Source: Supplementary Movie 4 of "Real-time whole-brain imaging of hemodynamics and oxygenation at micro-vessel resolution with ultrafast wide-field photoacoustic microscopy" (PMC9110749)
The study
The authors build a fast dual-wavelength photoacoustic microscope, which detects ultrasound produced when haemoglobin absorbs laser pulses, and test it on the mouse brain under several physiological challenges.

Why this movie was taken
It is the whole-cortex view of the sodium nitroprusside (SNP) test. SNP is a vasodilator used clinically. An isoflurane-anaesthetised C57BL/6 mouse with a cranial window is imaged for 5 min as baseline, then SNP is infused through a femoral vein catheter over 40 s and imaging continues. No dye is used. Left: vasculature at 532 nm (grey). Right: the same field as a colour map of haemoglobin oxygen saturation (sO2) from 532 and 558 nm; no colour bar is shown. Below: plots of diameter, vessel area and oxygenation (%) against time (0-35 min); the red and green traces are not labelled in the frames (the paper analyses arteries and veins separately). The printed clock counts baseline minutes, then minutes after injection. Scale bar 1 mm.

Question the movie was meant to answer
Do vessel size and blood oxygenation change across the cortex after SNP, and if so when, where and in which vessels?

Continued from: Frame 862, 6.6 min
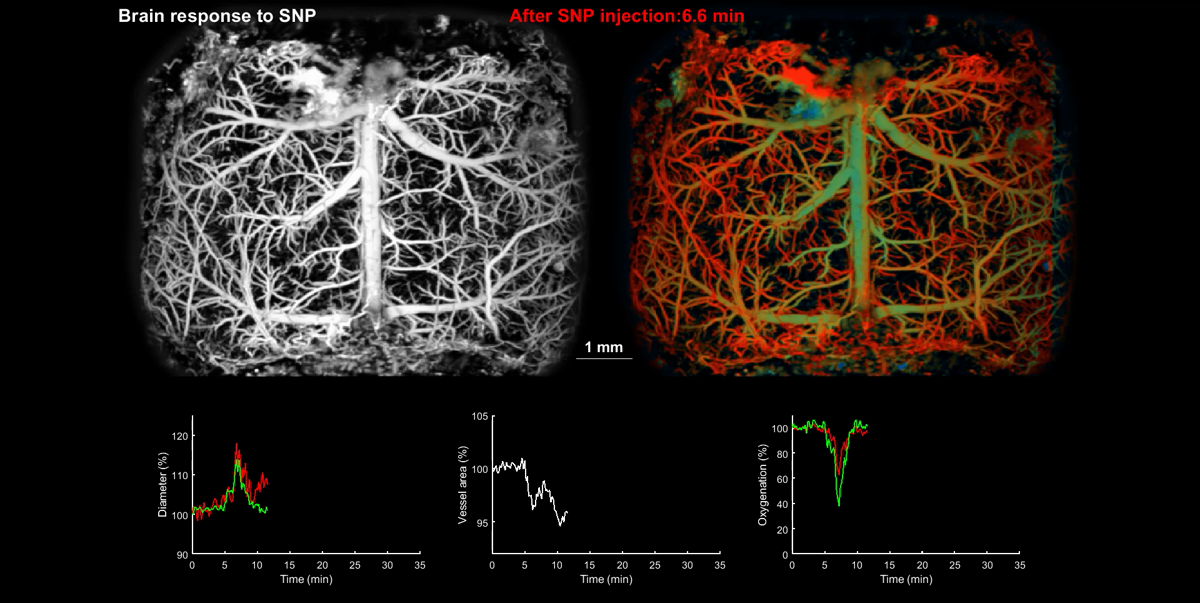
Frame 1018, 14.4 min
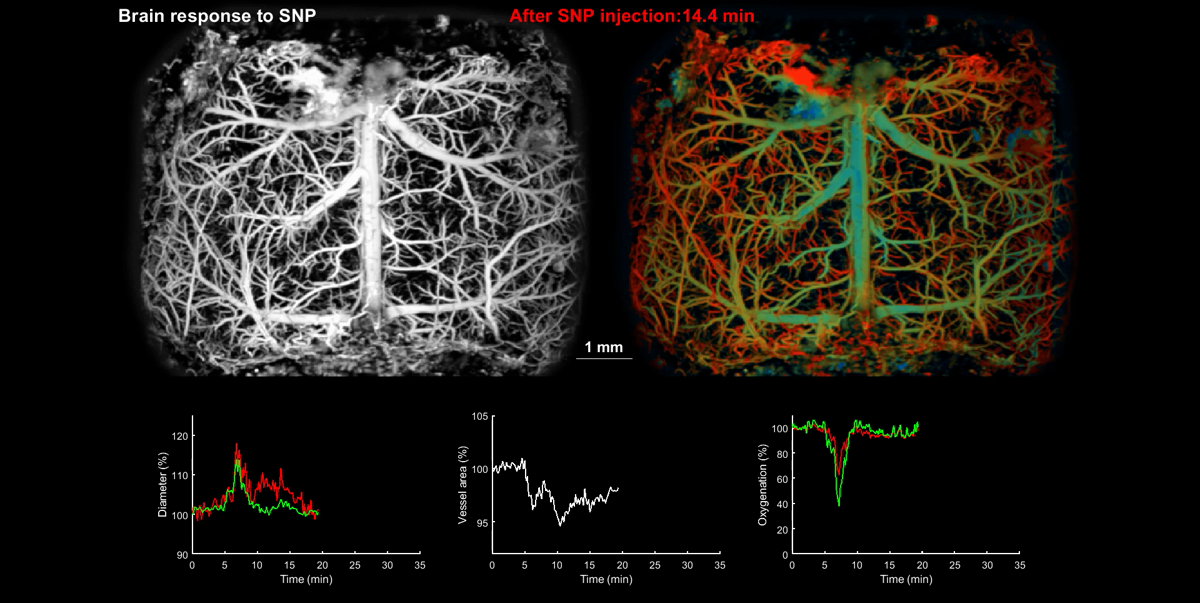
The cortical circulation comes close to its baseline state. The probably arterial diameter trace stays at roughly 105-108, spikes near 111-112 at about 8.7 min, then falls to about 100 by 14.4 min. The probably venous trace varies between about 100 and 104 and ends near 100. Across many vessels in the images calibre stays within 1-2% of baseline throughout, so most vessels had already regained their resting tone and the slow return concerns only the plotted arteries. Vessel area recovers partly, from about 96 to 98, and faint small vessels remain a few percent dim, so some may still be underfilled, or their signal may have drifted.

Oxygenation dips slightly to about 93-97 in both traces, then ends near 100. Because venous oxygenation does not stay raised while the plotted arteries remain wide, post-hypoxic hyperaemia looks less likely. Autoregulatory dilation that eases as blood pressure recovers fits better, though pressure is not measured.

The map, in contrast, reads the sinus and tributaries slightly more oxygenated than at baseline for most of this time. They swing from high to lower sO2 within the last 0.2 min, with many finer branches. A swing this brief is within the measurement wander and need not mean that flow has fallen.

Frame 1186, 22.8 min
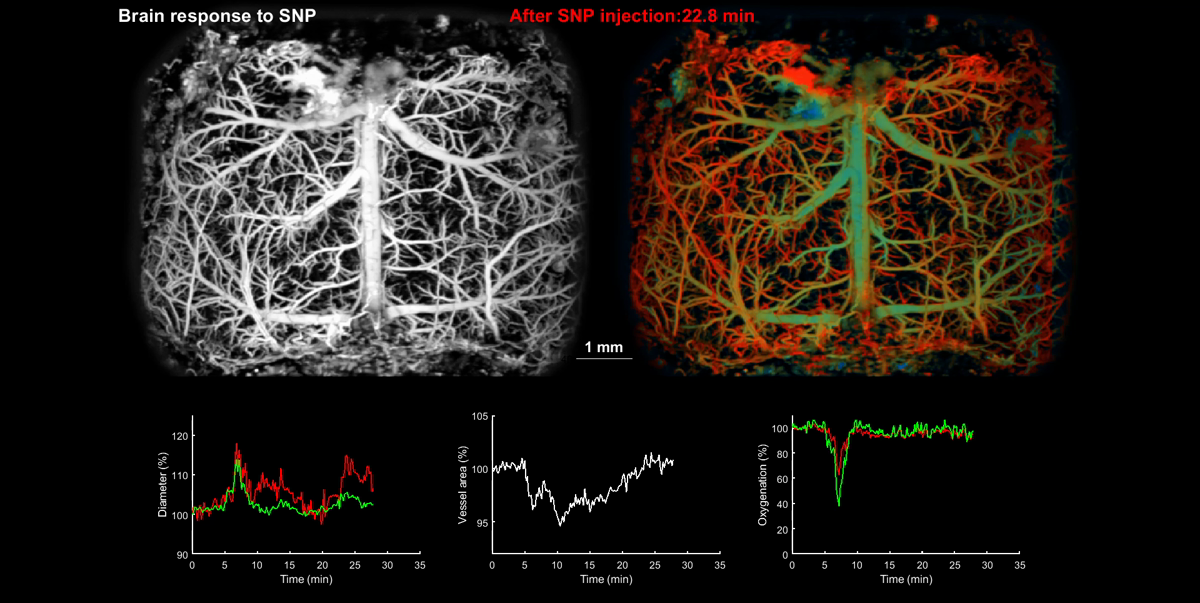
The plotted arteries widen a second time, but the cortical circulation as a whole does not. The probably arterial diameter trace dips to about 98, then climbs to nearly 115 by about 19 min, close to its SNP peak, and falls unevenly to about 106. The probably venous trace follows weakly, reaching about 105 before easing to 102-103. Averaged over many vessels, calibre rises only to about 101-102, so any real dilation is limited to a few arteries or to the way they were measured.

SNP should be long gone, and this comes without another collapse in oxygenation: both traces fluctuate around 92-104, and the sinus and tributaries swing between lower and higher sO2, as at baseline. Changing anaesthetic depth, carbon dioxide or blood pressure could relax arterial smooth muscle, but each would be expected to act across the cortex, and none is measured.

Vessel area climbs from about 98 to 100-101 and stays there, and the faintest small vessels now exceed their baseline brightness. Small vessels have probably refilled with red cells, although the overshoot shows that slow signal drift also contributes.

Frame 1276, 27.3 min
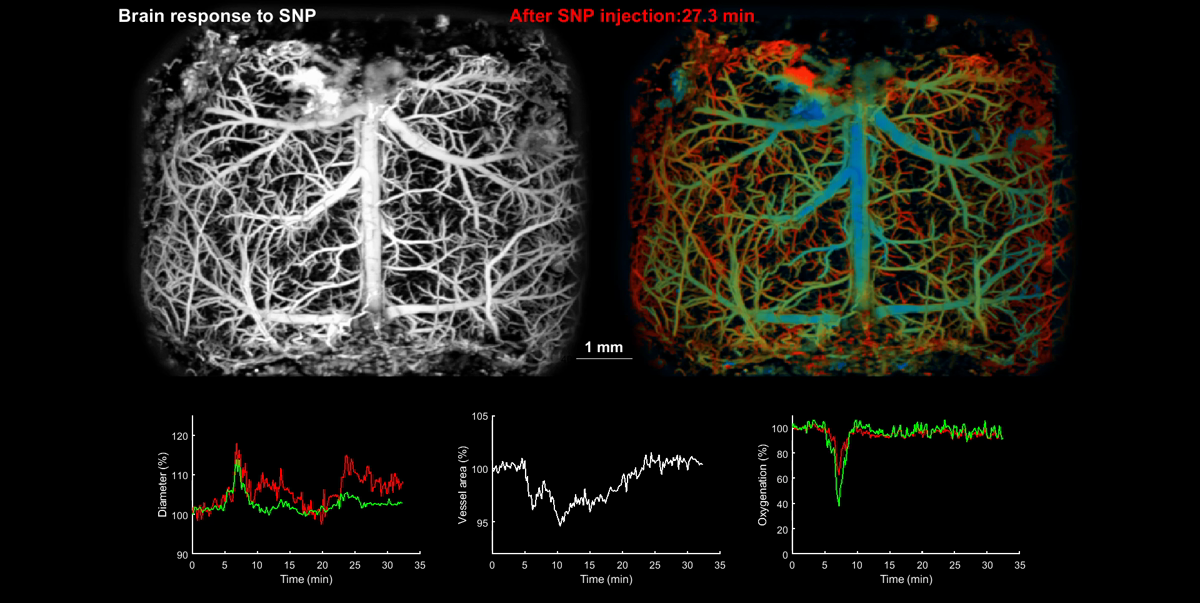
The cortical circulation settles into a steady state close to its starting point. The probably arterial diameter trace fluctuates between about 104 and 110 and ends near 108, above its baseline range, while the probably venous trace stays flat near 102-103. Across many vessels calibre is only 1-3% above baseline, so smooth muscle over most of the cortex has regained its tone; the larger excess belongs to the plotted arteries. Vessel area eases only from about 101 to just above 100, so the recovered small-vessel signal is largely retained.

Venous blood reads less oxygenated by the end: the sinus and its tributaries swing repeatedly around a level that slowly falls, recover partly at about 26.8-27.0 min, then drop by 27.3 min, with many finer branches following. Both oxygenation traces finish near 92, slightly below baseline but far above the SNP minimum. Slightly lower arterial saturation or greater extraction could explain this, but because vessels of many sizes shift together and the traces show no matching slow fall, wavelength-energy drift remains plausible. Only the early collapse and rebound clearly exceed the wander.

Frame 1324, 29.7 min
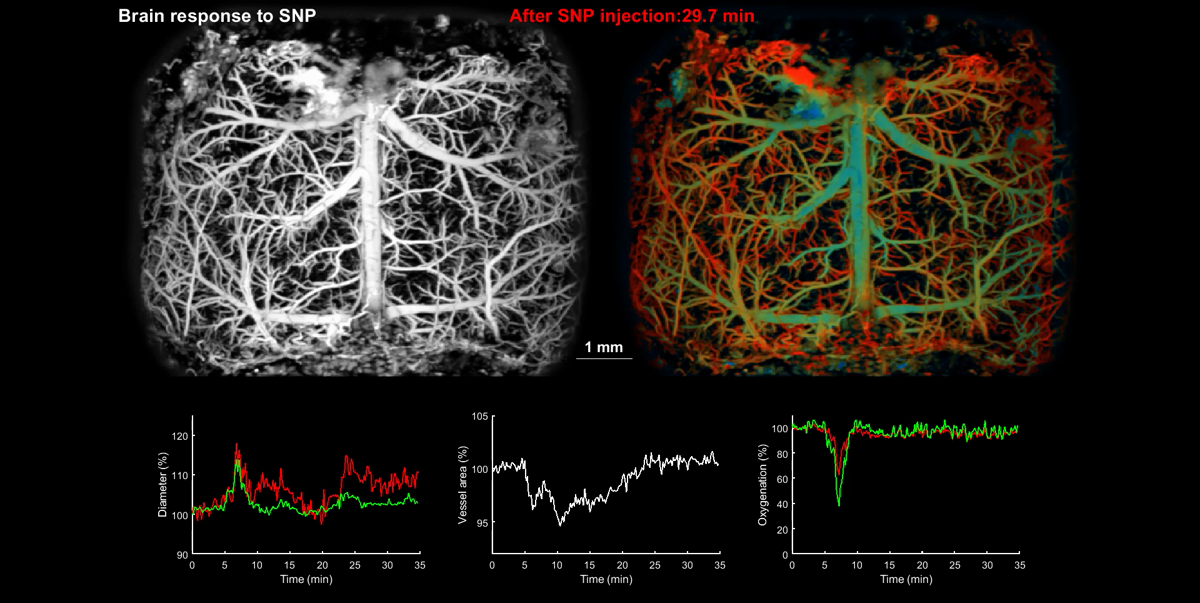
The cortical circulation ends the recording wandering around a steady state. The sinus and its large tributaries gain sO2 until about 27.9 min, lose some at 28.9 min, fall as low at 29.4-29.6 min as they were at 27.3 min, and rise again only in the last reading at 29.7 min. Many finer branches shift with them, yet both oxygenation traces end in the high 90s. Swings this brief, shared by vessels of all sizes, fit measurement drift or small changes in breathing equally well.

The probably arterial diameter trace fluctuates around 105-110 and ends near 110, while the probably venous trace touches 105 and returns to about 103. Averaged over many vessels calibre is only 1-3% above baseline, so general arterial relaxation is not evident, and without a vehicle control the late excess in the plotted arteries cannot be tied to SNP. Vessel area holds near 100-101, so small-vessel signal stays recovered.

Overall, the clear drug-linked event is the early, reversible desaturation, strongest in the probably venous trace and lowest at about 2-3 min after injection, with a modest dilation and a loss of signal from the smallest vessels.

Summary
Pial arteries feed the cortex, where tissue extracts oxygen, and veins drain blood into the superior sagittal sinus. During the 5 min baseline, calibre stayed within a few percent while sO2 wandered. SNP releases nitric oxide, which relaxes vascular smooth muscle throughout the body.

From about 0.2 min after injection began, the sinus and its tributaries lost oxygen, vessels began to widen, and the smallest vessels lost blood signal. The diameter traces peaked near 114-118% at about 1.9 min, but calibre averaged over many vessels rose only a few percent and showed no second climb. The oxygenation traces bottomed near 38% and 63% of baseline at about 2.2 min; the map was lowest at about 2.5-3.2 min. Falling perfusion pressure with greater extraction probably contributed, and lower arterial saturation may have too. The map recovered from about 3.4-3.7 min and its veins cleared by 6.6 min.

Average calibre was back near baseline by 5-7 min. The probably arterial diameter trace took until about 14 min, then rose again near 19 min without a matching change across the cortex. Plotted vessel area fell to about 94.7% at 5.5 min and recovered by about 20 min.

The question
Partly answered. Both vessel size and oxygenation change after SNP. Desaturation exceeds baseline wander, spans the cortex and is plainest in the sinus and large tributaries (1.0 and 3.3 min); the lower, probably venous, trace falls further and about half a minute before the other. Widening is modest, clearest in venous branches, and spread over both hemispheres with no region standing out. In oxygen-rich vessels its size is uncertain because their surroundings dim. The 114-118% in the plots describes selected vessels. By 14.4 min both measures are near baseline.

Timing and size of the trough remain uncertain because map and traces disagree at 2-3.5 min, and the map's low end saturates. One animal, unlabelled traces and no vehicle control or blood pressure also limit the answer.

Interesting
1. Venous sO2 falls within the infusion, together with the first widening, and the probably arterial trace follows about half a minute later. That order suggests low flow and greater extraction first; in other mice SNP lowers cortical flow before raising it (PMC6735377). A later fall in lung oxygen uptake is possible. In the same study's hypoxia movie nearly all vessels reach the low extreme, whereas many fine branches here do not, so deep arterial hypoxia is less likely. Confidence is moderate for low flow, low for the lung. Test with arterial blood gases, pressure and flow, and repeat under raised inspired oxygen.

2. Faint small vessels lose roughly 5-18% of their signal in the first two minutes while larger ones keep theirs. In the hypoxia movie small-vessel signal and vessel area instead rise with dilation, so desaturation alone does not explain the loss; low pressure or diverted flow could. The early fall is secure, the cause is not. The deeper plotted minimum at 5.5 min is not evident in the images. Test with two-photon counts of capillary red-cell flux.

3. The probably arterial trace reaches nearly 115% at about 19 min, while average calibre stays within about 2% of baseline. A few arteries may have dilated, or their measurement was noisy. Confidence that this is a cortical dilation is low. Test by marking the plotted vessels and repeating with vehicle, capnography and pressure recording.

